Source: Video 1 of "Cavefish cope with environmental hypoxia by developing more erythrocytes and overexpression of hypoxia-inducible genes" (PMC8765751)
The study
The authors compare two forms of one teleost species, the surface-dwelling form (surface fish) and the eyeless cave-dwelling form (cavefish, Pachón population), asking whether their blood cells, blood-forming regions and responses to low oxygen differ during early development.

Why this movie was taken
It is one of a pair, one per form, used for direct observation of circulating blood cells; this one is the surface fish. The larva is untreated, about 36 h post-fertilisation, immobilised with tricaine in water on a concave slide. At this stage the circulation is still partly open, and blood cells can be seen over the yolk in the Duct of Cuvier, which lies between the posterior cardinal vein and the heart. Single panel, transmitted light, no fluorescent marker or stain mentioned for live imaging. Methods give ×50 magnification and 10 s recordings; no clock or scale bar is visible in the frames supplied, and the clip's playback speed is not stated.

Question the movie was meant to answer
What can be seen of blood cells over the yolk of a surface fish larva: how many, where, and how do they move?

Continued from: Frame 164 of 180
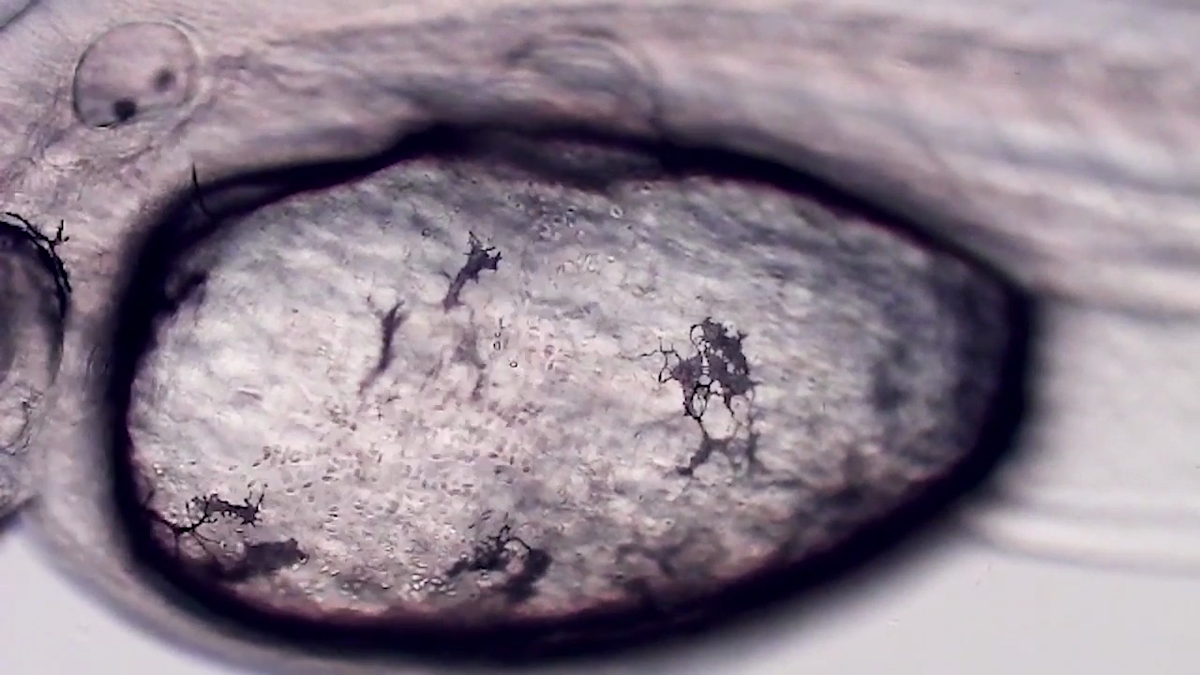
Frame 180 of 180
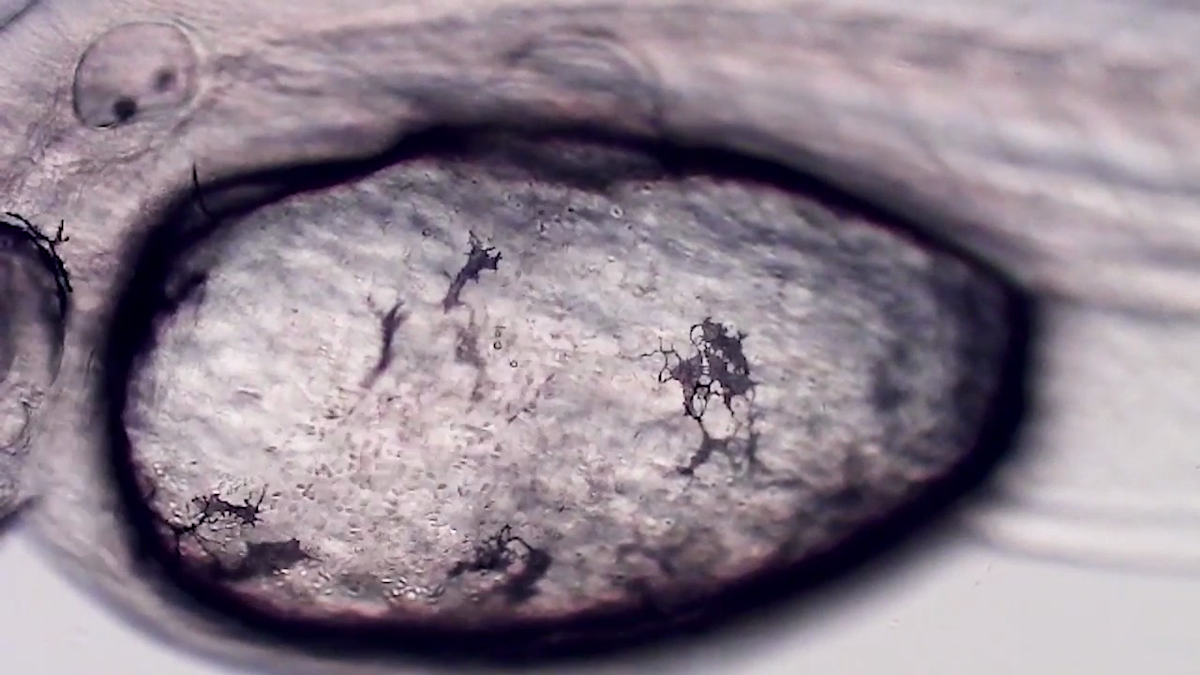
Blood along the anterior edge of the Duct of Cuvier advances toward the front and underside of the yolk, as steadily as in every earlier cycle. The loose row of cells above the anterior-ventral melanophore keeps much of its pattern while shifting forward and, less, ventrally, then begins to break up near that melanophore. It is a travelling group that runs along the edge of the sheet, and other cells take its place behind.

The heart again pushes the anterior yolk margin tailward abruptly and lets it recover gradually. The row does not wait for it: it covers about a third of a cell length per frame before, during and after the push. Flow over the open yolk is therefore close to continuous, and the broad duct probably damps a pulse that the heart imposes farther forward.

To the end, this surface fish keeps many cells over the middle and anterior-lower yolk, with the anterodorsal part nearly empty and no net build-up or loss.

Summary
The heart of this surface fish drives blood around a simple loop, and the Duct of Cuvier returns it across the yolk as a broad sheet of separate cells. Cells enter at the dorsal yolk margin behind the slender melanophores, run ventrally, then fan out headward toward the anterior-ventral yolk. They are probably mostly primitive erythrocytes, although no marker confirms this.

The front of the yolk is displaced tailward rhythmically, most likely by the beating heart next to it, though no chamber is resolved. There are 15 displacements, the first starting near frame 8 and the last near frame 169, 11 to 12 frames apart with no missed beat. Each begins abruptly and recovers more gradually. If the clip plays a 10 s recording in real time, this is about 1.6 beats per second.

Over the open yolk, flow is nearly continuous through the beat. Only close to the heart does it pulse: cells almost stop just before each displacement and run on as it occurs. Cell territory and abundance show no net change, so inflow and outflow are probably balanced.

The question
The movie answers this well for place and motion. Many cells occupy a fan over the middle and anterior-lower yolk, and few lie anterodorsally or over the posterior yolk. Number is approximate: roughly 300 dark specks can be picked out in the fan in any frame, with no trend through the movie, but overlap prevents an exact count.

Direction is clear from the first frames: ventral at the inlet, then headward and ventral. Speed falls from just under one cell length per frame at the narrow inlet to about a third to a half over the broad sheet. Absolute speed is unknown without a scale or time base. The file also skips a time step about every 11 frames, so cells seem to leap then; these leaps are not heartbeats. One untreated fish cannot show whether cavefish differ.

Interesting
1. The yolk margin records a regular, asymmetric beat, with abrupt displacement and slower recovery. Inflow near the heart restarts at about the moment of displacement, so the push may be the atrium refilling against the yolk; a change in the ventricle's shape could also do it. I am confident of the rhythm and the inflow timing but not the chamber. High-speed imaging of a labelled heart, alongside the margin, would assign the phase.

2. Blood cells largely spare the anterodorsal yolk throughout, and cells at the edge travel parallel to it. An endothelial boundary could confine them, or flow alone could keep them away, since the circulation is still partly open. The distribution is certain and its cause is not. An endothelial reporter combined with injected fluorescent tracer would show whether plasma enters the cell-poor area.

3. Inflow near the heart stops and starts with each beat, while the sheet a short way upstream hardly changes speed. The wide, shallow duct may swell and store blood during each pause, or cells may take other paths forward. The contrast is well supported, its explanation is not. Imaging the duct's depth through the beat, before and after reversibly slowing the heart, would test this.

